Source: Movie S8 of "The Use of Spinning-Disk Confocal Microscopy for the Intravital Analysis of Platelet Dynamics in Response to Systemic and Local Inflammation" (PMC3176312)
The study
The authors label platelets inside living, anaesthetised mice, either with an injected anti-CD49b antibody or with a CD41-YFP transgene, and film them in several tissues with and without the bacterial product LPS to follow how platelets behave during inflammation.

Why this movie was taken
It is part of the description of platelets and neutrophils in the inflamed liver. A wild-type C57BL/6 mouse was given LPS (1 mg/kg, intravenously) 4 h before imaging of the externalised liver. Platelets are red (PE anti-CD49b; the antibody also stains rare, larger, fainter NK cells), neutrophils are blue (Alexa Fluor 647 anti-Gr-1), and green is liver autofluorescence, included to show the vessels. Single panel, 20× objective. The colours are captured one after another, so a fast-moving object can appear at different positions in different colours. No clock is printed; the frame interval is not stated for the movie. Scale bar 20 µm.

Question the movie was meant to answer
How do platelets and neutrophils behave in the liver vessels after LPS, and how are they positioned relative to each other and to the vessels over time?

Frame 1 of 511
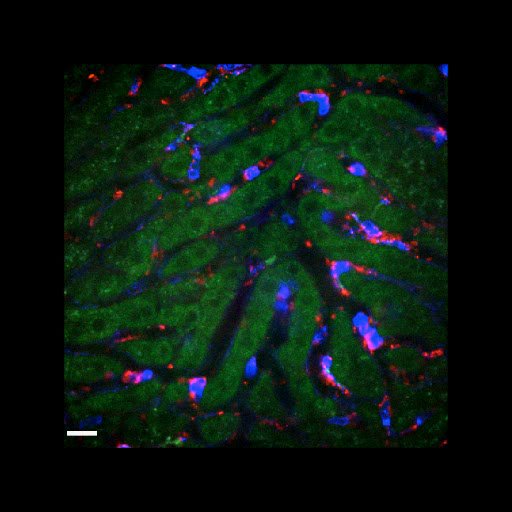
Liver sinusoids carry blood between plates of hepatocytes, whose autofluorescence outlines the vessels as dark, branching channels; round dim nuclei are visible within the plates. Several channels converge on wider ones; blood might drain there toward a central venule or be handed out from a portal one, and one frame cannot show which. The sinusoids are barely wider than a neutrophil, so a leukocyte that stops there leaves little room for flow. Normally most platelets sweep through singly. In other work on endotoxaemic liver, neutrophils are retained largely by CD44 binding hyaluronan on the endothelium (PMC4330908), and platelets then bind the neutrophils already held (PMC7918512). The movie asks whether that partnership holds over time here.

Four hours after LPS, the liver already contains many Gr-1-positive neutrophils, mostly inside sinusoids, some elongated along the channel or bent at branch points as if moulded to the vessel. Anti-CD49b-labelled platelets sit singly and in clusters, many capping or trailing neutrophils, while at least one neutrophil is nearly bare and other platelets lie along walls without a neutrophil. Signal overlap suggests close apposition, but not proof of binding. The faint Gr-1 lining of some vessels may be Ly6C on endothelium, which this antibody can recognise and which mouse vessels carry (PMC8744623). Long, open stretches of sinusoid remain, so obstruction appears patchy; only later frames can separate arrested cells from passing ones.

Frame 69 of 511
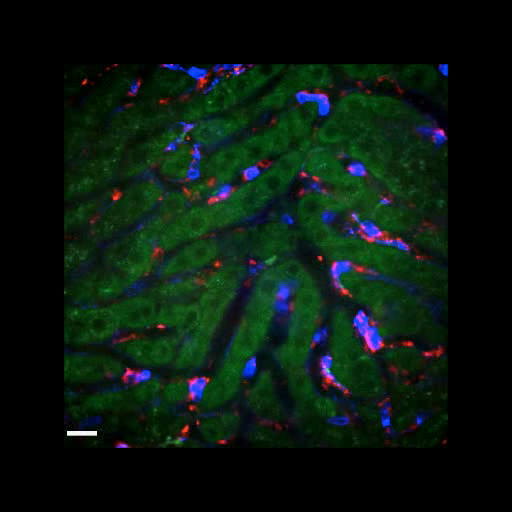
Most of the neutrophils are arrested rather than passing: nearly every Gr-1-positive cell keeps its place and much of its shape, including the one bent around a branch point, which shifts only slightly. That stability favours firm adhesion, perhaps helped by tight fit in the narrow sinusoid; the movie cannot separate the two, and crawling is minimal so far.

The platelets split into two populations. Those capping or trailing neutrophils largely persist, which strengthens the case for binding over chance overlap. Others are transient, so blood still flows past the arrested cells. In the long straight sinusoid below the convergence one platelet is seen three times, each time 10-20 µm farther on, and later another appears to cover nearly 40 µm; both run away from the convergence, so this channel is fed from there rather than draining toward it. In the wide channel, single platelets appear at different points and are soon gone. The neutrophil pair beside that channel acquires a platelet signal on its flank early in the interval, which stays for several sampled frames before breaking into smaller spots. Platelet coverage therefore seems to be remodelled on a stationary neutrophil, probably through capture, sliding and detachment. The nearly bare neutrophil stays put too, so visible platelet coverage is not needed to hold it.

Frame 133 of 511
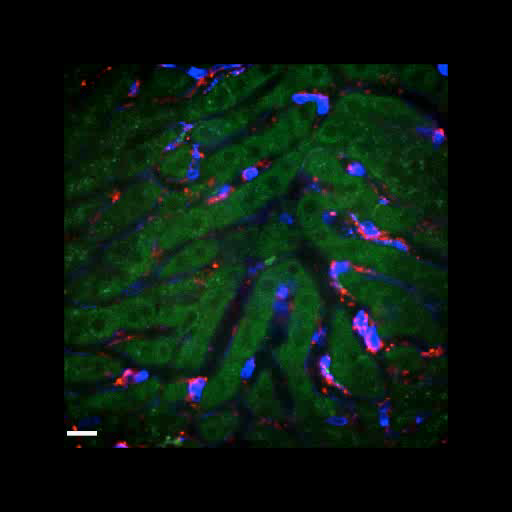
Neutrophils remain firmly arrested while the platelets around them keep exchanging. Nearly every Gr-1-positive cell holds its position, and the one bent at a branch point only lengthens its arm slightly along the sinusoid, so at most it creeps.

Platelets join several arrested neutrophils. A small neutrophil near the central channel gains a CD49b-labelled spot late in the interval and keeps it to the end, consistent with capture from blood. Platelets line up just beyond the hooked neutrophil's platelet tail, and those at the outer end of another cluster become more prominent, probably by sliding or new recruitment. The neutrophil pair gains platelet signal on its flank, while the platelet string in the adjoining branch keeps much the same total signal.

The straight sinusoid shows where passing platelets go. Several spread out along it, then appear as streaks beside the wedge-shaped neutrophil at its downstream end, and next as a streak on that cell's far side, at the mouth of a side branch. They are most likely platelets smeared by fast flow, although the individuals cannot be matched from one exposure to the next. The wedge-shaped neutrophil therefore does not seal the vessel: blood rounds it into the side branch. The larger platelet-neutrophil partnerships endure even as individual platelets come and go.

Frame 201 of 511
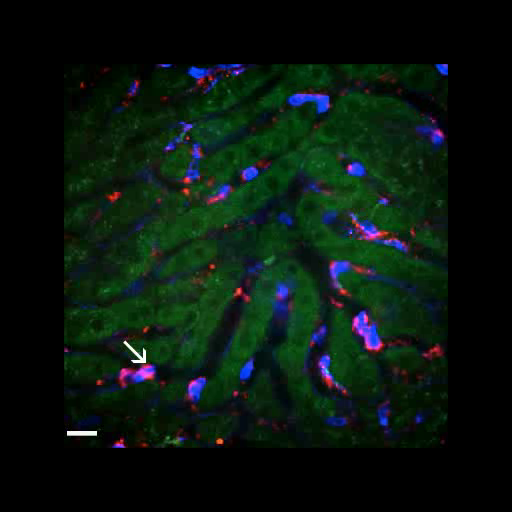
A platelet-coated neutrophil travels down the straight sinusoid, touches one arrested neutrophil, moves on and lodges on another. A dense CD49b cluster first appears in the upper part of the channel. By the next exposure it is about 55 µm downstream, on the wedge-shaped neutrophil, where the Gr-1 area almost doubles; one exposure later the wedge-shaped cell is back to its former size. The newcomer has rounded the corner into the side branch and meets the bare, upstream end of the neutrophil held there, where the authors' arrow comes to rest. The Gr-1 area at that site grows from about 90 to 160 µm² and stays so, which is what one added neutrophil would give, and most of its platelets stay with it.

On arrival its platelet signal lies about 11 µm ahead of its Gr-1 signal, and the two coincide once it stops, so that offset came from capturing the colours in turn. The brief stop at the wedge-shaped cell shows that contact between neutrophils is not enough for arrest; the second resident probably offered a better foothold, a tighter fit or both.

Capture is not always lasting: the small neutrophil near the central channel has lost its platelet spot. A new small cluster now sits in the straight sinusoid, too recent to call adherent. Other neutrophils remain arrested.

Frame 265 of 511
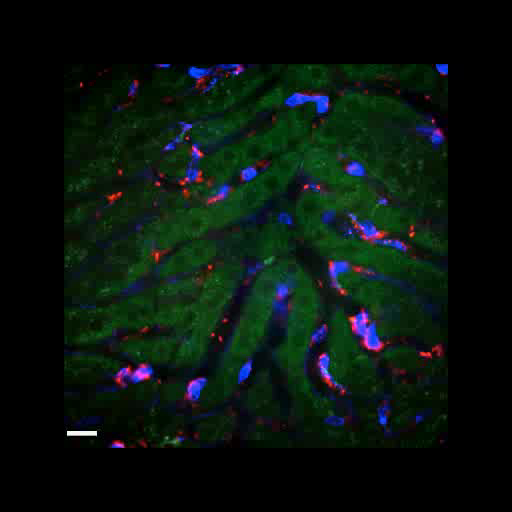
Flow in the straight sinusoid is now slow enough for individual platelets to be followed away from the convergence. The new platelet cluster does not stay adherent: it advances about 17, 15 and then 11 µm between successive exposures, and is gone as it nears the wedge-shaped neutrophil. Those steps are a third or less of the 55 µm that the platelet-coated neutrophil covered in one exposure. Extra resistance from that neutrophil, now lodged in the side branch downstream, could explain slower flow; drag or brief contact of the cluster with the endothelium is also possible. Separate platelets then enter from the same end, and three of them barely advance over several exposures before shifting roughly 10 µm together. Moving in step suggests that stop-and-go flow carries them, more than separate tethers to the wall.

The platelet-coated neutrophil complex in the side branch stays put throughout, strengthening the case for lasting adhesion. No comparable new coat forms there or on the nearby wedge-shaped neutrophil, so platelet delivery alone does not guarantee capture. Other neutrophils remain arrested, with only small changes in platelet coverage.

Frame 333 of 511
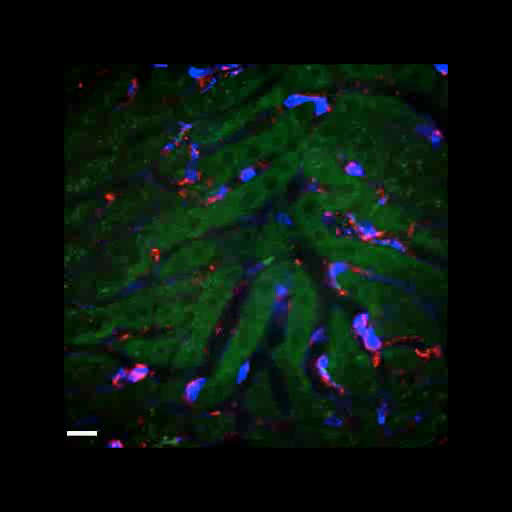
Platelets on the arrested neutrophil pair beside the wide channel redistribute toward its end away from the convergence. CD49b signal weakens along the opposite flank while a tail forms at the far end; that tail then becomes a distinct cluster a few micrometres into the branch beyond, where it stays through the rest of the interval, changing shape. The likeliest explanation is that flow drags loosely bound platelets along the neutrophils until they catch on endothelium or a thin tether, though fresh platelets could instead have been captured there. The direction fits the flow inferred earlier. A platelet string in the adjoining branch also becomes more continuous.

The neutrophils themselves barely move, so platelet turnover does not dislodge them. Isolated platelets still appear briefly in the wide channel, suggesting that flow continues, and the straight sinusoid's loose trio has gone. Two neutrophil-free platelet clusters persist but become more compact, so platelets can probably also hold to the vessel lining, or to resident macrophages, which are unlabelled here.

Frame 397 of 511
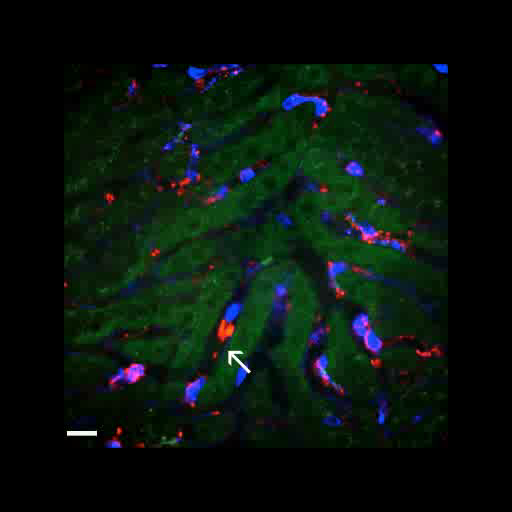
A neutrophil and a dense mass of platelets are now travelling together down the straight sinusoid, away from the convergence, as the earlier platelet-coated neutrophil did. CD49b signal appears faintly at the upstream end with diffuse Gr-1 signal behind it; at the next exposure, about 36 µm downstream, both are bright and compact, with the platelets ahead of the neutrophil. The partnership can therefore probably form before local arrest, in blood or at an upstream wall, although entry as a pair shows neither where they met nor that they are bound.

The platelets may not really lead. Their signal lies about 19 and then 14 µm ahead of the Gr-1 signal, always in the direction of flow, and in the earlier arrival such an offset vanished as soon as the cell stopped. The likeliest reading is a coat on the neutrophil itself, displaced because the colours are captured in turn; a platelet aggregate pushed along in front remains possible.

Whether the pair will arrest is not yet clear. The resident neutrophils, including those downstream, hold their places, while a platelet spot appears beside one end of the branch-bending cell, perhaps newly captured.

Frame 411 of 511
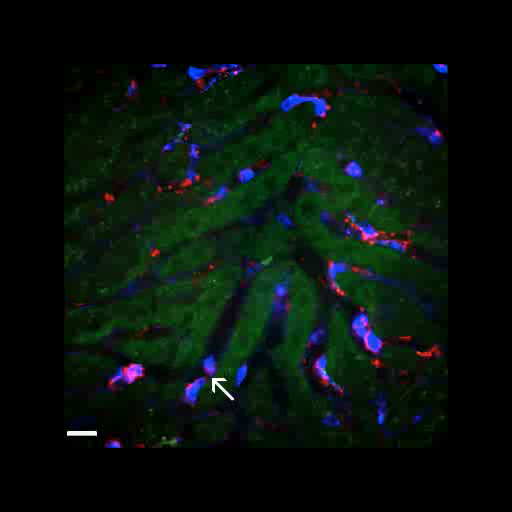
The travelling neutrophil stops at the downstream end of the straight sinusoid, immediately upstream of the wedge-shaped resident and beside the mouth of the side branch. It covers about 36 µm between one exposure and the next, settles some 2 µm farther, then holds its place to the end. This abrupt stop probably reflects narrowing of the path by the resident cell together with adhesion to endothelium or to that cell. The earlier neutrophil paused at the same corner and passed, so the corner alone need not trap a cell; the hold is still short.

Most of the dense platelet signal does not arrest with it. CD49b signal has fallen by roughly nine-tenths at the first sighting at the new site, leaving only modest overlap on the neutrophil's downstream side, although the Gr-1 signal is still bright and so in focus. The platelet-rich complex in the side branch shows no clear matching gain. The platelets were therefore probably stripped off and carried onward or out of the plane, so they were at best partly bound to this neutrophil.

Brief platelet streaks in neighbouring channels show that blood keeps moving elsewhere, while the other neutrophils stay arrested.

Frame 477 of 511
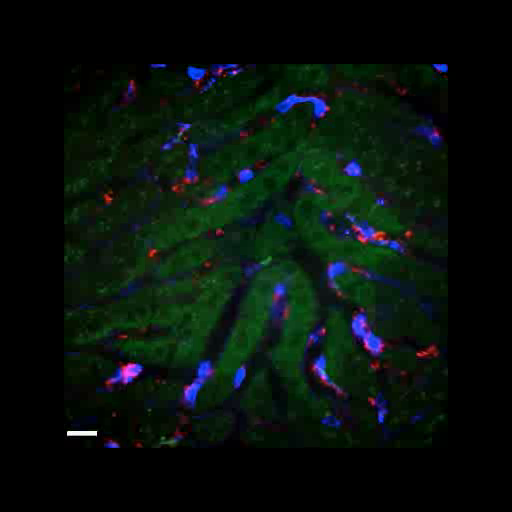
The neutrophil that arrived in the straight sinusoid is still held, which makes arrest more convincing than a brief pause. It creeps a few micrometres downstream until its Gr-1 signal meets that of the resident neutrophil, forming a two-cell column. Pressure from upstream blood, active crawling or both could close that gap.

Blood also brings it new platelets, which it does not keep. Midway through, a small loose cluster runs down the channel in steps of roughly 15-20 µm, spreads over the upstream face of the newly arrived neutrophil, and has almost gone by the next exposure. Contact alone therefore does not rebuild a coat; only modest CD49b signal remains. Faint platelet signal then lies in the side branch, so the platelets may have slipped past into it. The brighter spots just beyond the column more probably arrive from a joining vessel, where a platelet had been waiting.

Elsewhere, platelet capture and loss continue on stationary neutrophils. The cell at the upper end of the curved sinusoid gains a platelet at its tip midway through, which stays, while the hooked neutrophil's platelet tail thins. Platelets on the large cluster also gather into fewer, denser patches, perhaps by aggregating. Neutrophil arrest thus remains far more stable than its platelet covering.

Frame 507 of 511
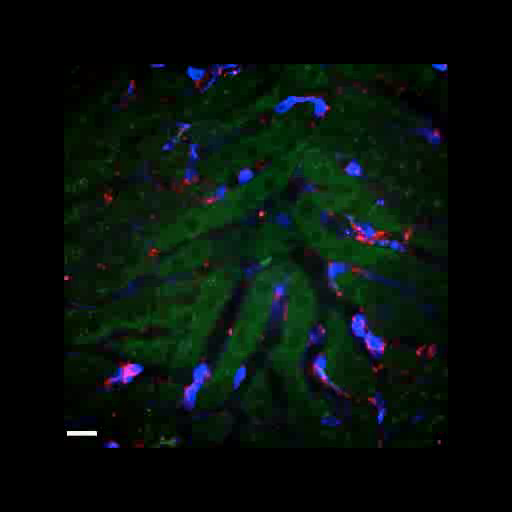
Platelets still reach the two-neutrophil column in the straight sinusoid, so the arrested cells have not stopped flow there. A platelet first seen midway along the channel is probably the one that then appears about 30 µm downstream, just short of the column. It lingers there for three exposures, fading, and is gone by the end, when another platelet is midway along. Meanwhile a platelet spot shows at the mouth of the side branch, beside the column, so plasma and some platelets probably still slip past into that branch. The pause was too weak or brief for lasting capture, and the platelet spots beyond the column also disappear. Both column neutrophils stay packed together.

Elsewhere, platelets briefly line up in the branch leading to the curved sinusoid, then clear. The tail of the lower neutrophil there becomes thinner and longer, as if drawn out by flow, while the neutrophil-free cluster beyond the pair loosens into two parts.

Over this movie, then, neutrophil arrest is the stable element, the main exception being the branch-bending cell, one arm of which has advanced some 13 µm. Platelets are a changing population around it: some persist, but most arrivals move on.

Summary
Four hours after LPS, neutrophils lodge in the liver sinusoids and stay, while platelets bind, slide, detach and flow past them. Most Gr-1-positive cells present at frame 1 are still in place at frame 507. Firm adhesion, helped by a tight fit in the narrow channels, probably holds them. Flow continues in open channels, and in the straight sinusoid it runs away from the convergence and turns into a side branch.

Two platelet-laden neutrophils arrive by this route and end differently. Between frames 152 and 173 the first touches the wedge-shaped resident, moves on, and lodges on the neutrophil in the side branch; Gr-1 area there rises from about 90 to 160 µm², and the complex is still platelet-rich at 507. Around 397 a second neutrophil travels with a dense platelet mass; by 401 it has stopped behind the wedge-shaped resident with roughly a tenth of that platelet signal, and by 449 the two form a column. A platelet cluster reaches the column at 443 and is almost gone by 449, so flow there has not ceased. Elsewhere, platelets redistribute along the neutrophil pair (265–333), and the wedge-shaped cell loses most of its early cap.

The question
The movie answers the question partly. It clearly shows neutrophils mostly within sinusoids, nearly stationary, with platelets clustered on their flanks and ends (frames 1, 133, 333, 507). It also shows that platelet coverage changes faster than neutrophil position, that a neutrophil can arrive with platelets and keep them (152–507), and that another can arrest after most of its platelets have gone (397–411).

Binding is not proven: close signals in one optical plane limit contact claims, and sequential colour capture shifts moving platelets ahead of their neutrophil. Dimming signal and focus drift make slow platelet losses less certain. The study's untreated-liver movie shows few adherent neutrophils, which fits recruitment by LPS, but without a blockade this movie cannot attribute arrest to platelets or to any one adhesion molecule. Without a frame interval, speeds and dwell times are unknown; each exposure is simply held for about six frames.

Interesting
1. The branch-bending neutrophil spans roughly 19 µm at frame 1 and 35 µm at 507. One arm advances while the other end holds, leaving a thin bridge. This could be crawling with a stuck rear, stretching by flow, or two cells separating. Elongation is fairly certain; the cause is not. Membrane and nuclear labels in 3D, with Mac-1 or CD44 blockade, would help.

2. Arriving with platelets does not guarantee a lasting coat: the first newcomer kept most of its platelets, while the second lost most within one exposure and did not hold the cluster that reached it later. Neutrophil activation, platelet activation or local shear might decide this. Confidence is low, with two events. Faster simultaneous imaging with P-selectin or PSGL-1 blockade and an activation reporter could test it.

3. Some CD49b-positive clusters persist without a visible neutrophil (133–411), so endothelium or Kupffer cells may hold platelets; an NK cell is possible for some. Persistence is fairly certain, the anchor unknown. F4/80 and NK1.1 labelling, CD41-YFP platelets and Kupffer-cell depletion would separate these options.

